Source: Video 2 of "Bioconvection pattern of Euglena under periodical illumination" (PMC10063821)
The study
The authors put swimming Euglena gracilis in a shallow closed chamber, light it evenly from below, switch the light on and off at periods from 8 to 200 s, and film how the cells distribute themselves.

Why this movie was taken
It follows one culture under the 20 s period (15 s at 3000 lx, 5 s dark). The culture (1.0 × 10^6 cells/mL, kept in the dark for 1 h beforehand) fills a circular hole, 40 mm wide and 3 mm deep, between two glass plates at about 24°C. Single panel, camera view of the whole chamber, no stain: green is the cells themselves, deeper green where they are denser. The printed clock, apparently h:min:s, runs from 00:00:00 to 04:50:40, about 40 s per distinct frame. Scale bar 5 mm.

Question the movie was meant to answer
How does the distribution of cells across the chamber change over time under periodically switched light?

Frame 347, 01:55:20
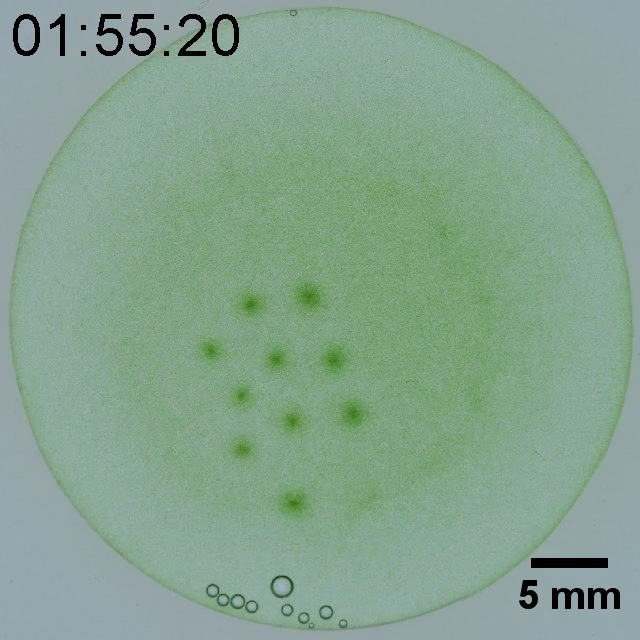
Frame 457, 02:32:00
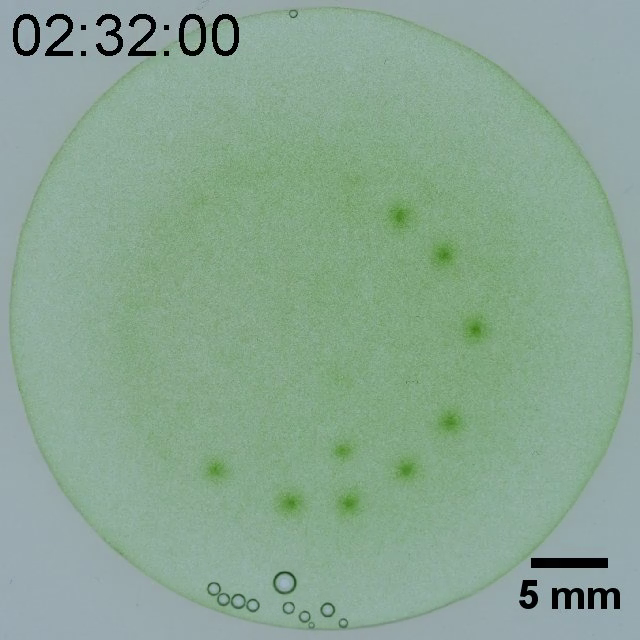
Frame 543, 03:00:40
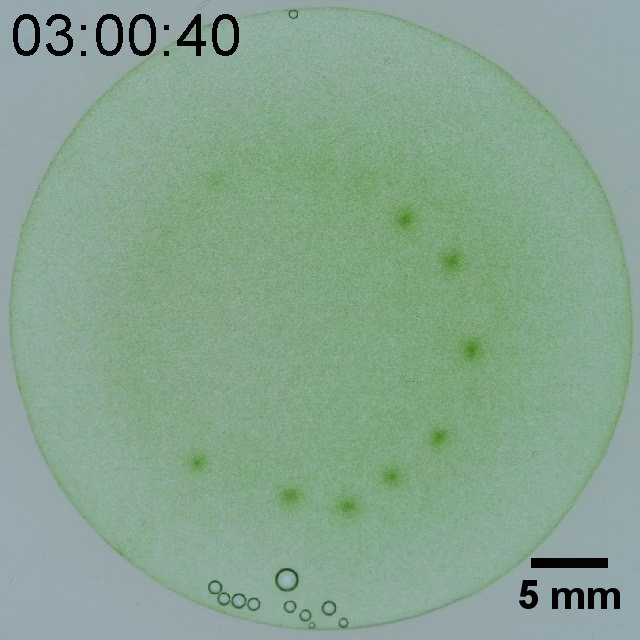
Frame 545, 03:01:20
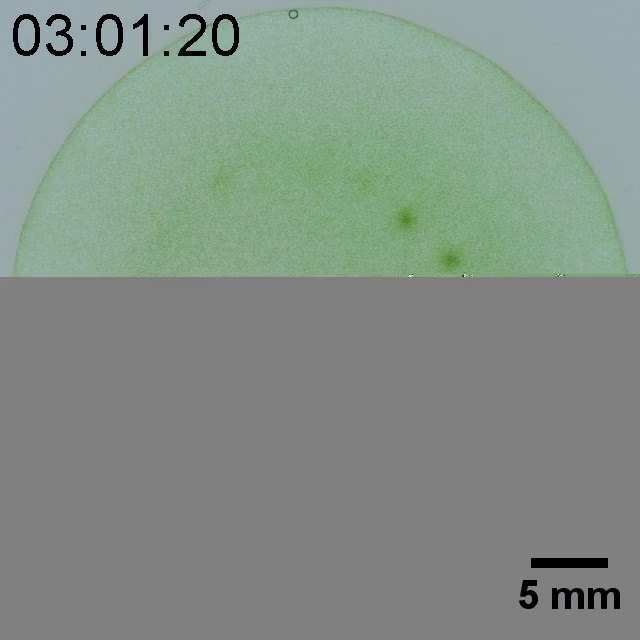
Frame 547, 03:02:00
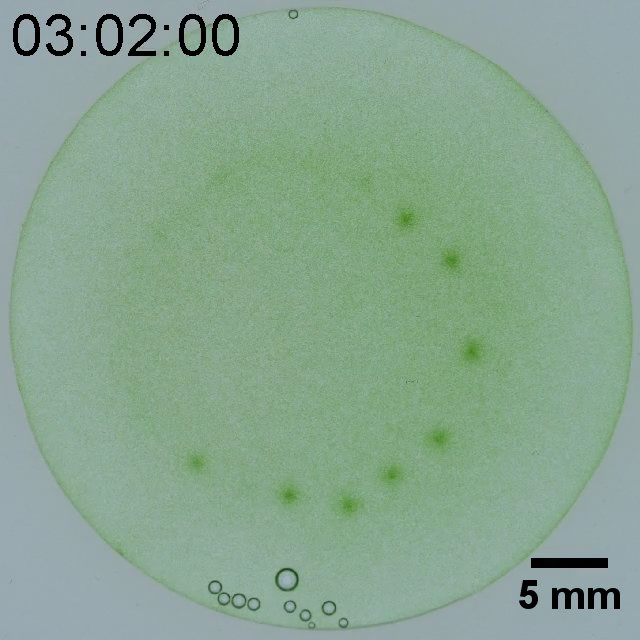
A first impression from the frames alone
The colony is extinguished in spatial order after the arc forms, with plume number overshooting and then falling. Seen: at 02:12:40 nine inner plumes coexist with six on or near the arc. By 02:21 the plumes farthest from the arc are fading or gone, by 02:29 most of the colony is gone, and by 02:37 essentially only the arc remains. Inner plumes shrink and pale mostly in place; one outer colony member joins the arc. Total plume number thus rises to about fifteen and falls to eight. Inference: the arc may intercept cells, but the farthest plumes dying first is not what simple nearest-neighbour competition predicts. They may have been cut off from a supply arriving through the rest of the colony, or a chamber-wide gradient may be sweeping across. The loss of several plumes within minutes, after over an hour of stability, suggests a minimum viable plume size.

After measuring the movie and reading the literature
Inner plumes die in order; ring survives
In one dish of swimming Euglena under flickering light, eight plumes of sinking cells in the middle of the dish weakened at about the same time and then vanished one by one from left to right, while eight plumes on a surrounding ring, including one that had drifted there from the middle, outlived them.

One run cannot show cause. A replicate, a rotated chamber and masked arc plumes would be needed, and this file offers none.

A Euglena plume is a column of sinking cells fed by cells that swam up, away from the light below. Nine plumes kept their number from 50 to 97 minutes, though they were slowly paling. New plumes then formed an arc; the total reached 16 at 134-136 minutes and fell to eight by 160.

Eight of the nine colony plumes vanished between 136 and 156 minutes, exactly left to right. The axis was picked afterwards, but straight axes allow only 54 of 40,320 orders. Each faded where it stood; whether its cells spread outward or swam elsewhere is not seen. Distance to the nearest arc plume predicts the order only weakly.

The decline came before the sequence. Summed colony strength turned down at 104 minutes and the arc's rose from 109, with overlapping uncertainty, so neither can be called first. No far-to-near sequence was detectable in the onset among the eight. Their later order was already present in plume strength at 55-75 minutes (rho 0.88; 0.82 or more leaving out any one), before any arc plume. It was absent at 45-55 minutes and weaker at 80. Strength and position are tangled, so strength need not be the cause.

Place mattered. At 133 minutes, eight of eight interior plumes were about to be lost, and eight of eight on the ring outlived them; all 13 later-born plumes appeared on the ring. The ring was fitted to survivors, which makes this partly circular. The ninth colony plume is the better evidence: as weak as the doomed ones, it reached the ring and lasted 90 minutes longer, then faded too. Diffuse green also moved from interior to ring, starting before the deaths. Yet local density did not predict the order, and the left ring gained green while staying nearly empty of plumes.

The arc gained as the colony weakened, so it may have triggered the decline. But as the last 229 units left the colony, the arc slipped from 301 to 279. A single minimum size is unlikely.

The 200 s movie shows neither arc nor loss, under different light. The paper's text stops at 3000 s; Figure 2D plots the replacement without comment. Plume birth, merging and threshold loss are known elsewhere; what is left is this plume-by-plume account.

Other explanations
(a) The arc takes the colony's cells. For: the two turn at the same time; from 110 to 135 min the colony lost 122 units while the arc gained 245; mean arc strength rose 8-15% around the first three deaths. Against: from 135 to 155 min the colony lost 229 units while the arc went from 301 to 279; nearest-arc distance is a weak predictor. It may start the decline; it does not hold the cells later. About 28%, and it can coexist with the main reading.
(b) Far plumes cut off from a supply. For: the order. Against: no detectable far-to-near sequence in the onset of decline (8 plumes), and after deaths the nearest surviving interior plumes fell 15-38%. Continued decline of neighbours is what a spreading supply loss could also look like, so this is not excluded. About 8%.
(c) One minimum viable size. For: contrast goes from 0.08 to 0.05 in 1.3-2 min in 8 of 8 interior plumes. Against: the ninth took 13 min and lived on below it; arc plume 10 averaged 0.083 late, with 107 min below 0.10. As a single size, unlikely; a place-dependent threshold remains possible.
(d) Lamp, tilt or temperature asymmetry. For: raw absorbance at time zero rises left to right in both movies. Interior right-minus-left diffuse green also rose from 0.0015 (60-80 min) to 0.0055 (120-130 min), a change a fixed lamp pattern would not make by itself. Could set the direction; not testable.
(e) Imaging artefact. Rim fixed, and arc and colony plumes change oppositely in the same frames. Under 2%.

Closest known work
Nearest: PMC10063821 (opened, the source): same run, and Figure 2D plots the replacement. Left as new: the plume-by-plume account, i.e. shared decline, ordered loss, earlier strength as predictor, and the survival of the plume that reached the ring.
PMC12806025 (passages read): Bacillus subtilis plumes migrate, merge and are born into a stable hexagonal lattice. Same: plume turnover. Differs: bacteria in oxygen gradients; no ordered loss in place in the passages read.
PMC11789023 (passages read): Chlamydomonas plumes appear or vanish with light intensity, with bistability near threshold. Same: plumes lost as conditions cross a threshold. Differs: anaerobic, red light; no localised cluster replaced by a ring in the passages read.
PMC5199022 (passages read): Euglena flux along light gradients as a possible cause of localisation; cites Suematsu 2011 and Shoji 2014 (initial-state dependence), which I could not open and which may hold related transitions.
PMC4823988 (search listing only): ring-shaped Chlamydomonas distribution around a bubble plume; different cause.

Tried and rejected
A check returned nothing and was rerun as a check. Distance to nearest arc plume, chamber centre or fitted arc centre: no significant link to death order. Local diffuse density: not significant. Left-to-right trend in plume births: rho -0.33, p 0.30. Whole-chamber cell balance: mean undefined in the masked pixels, and the 230 units lost would shift mean absorbance by only about 0.001 (estimate). Neighbour spacing correlated with survival over nine plumes (rho 0.77, p 0.016), one of many tests and not relied on. Breakpoint fits for single plumes spread from 99 to 114 min with wide intervals, and the ninth plume's is at 77 min, so 'together' means within about 15 min, for the eight. My first report said cells were released in place; the halo does not rise, so I withdrew that. Video1 track losses at period index 29 come from one anomalous frame (793, 174 false spots).

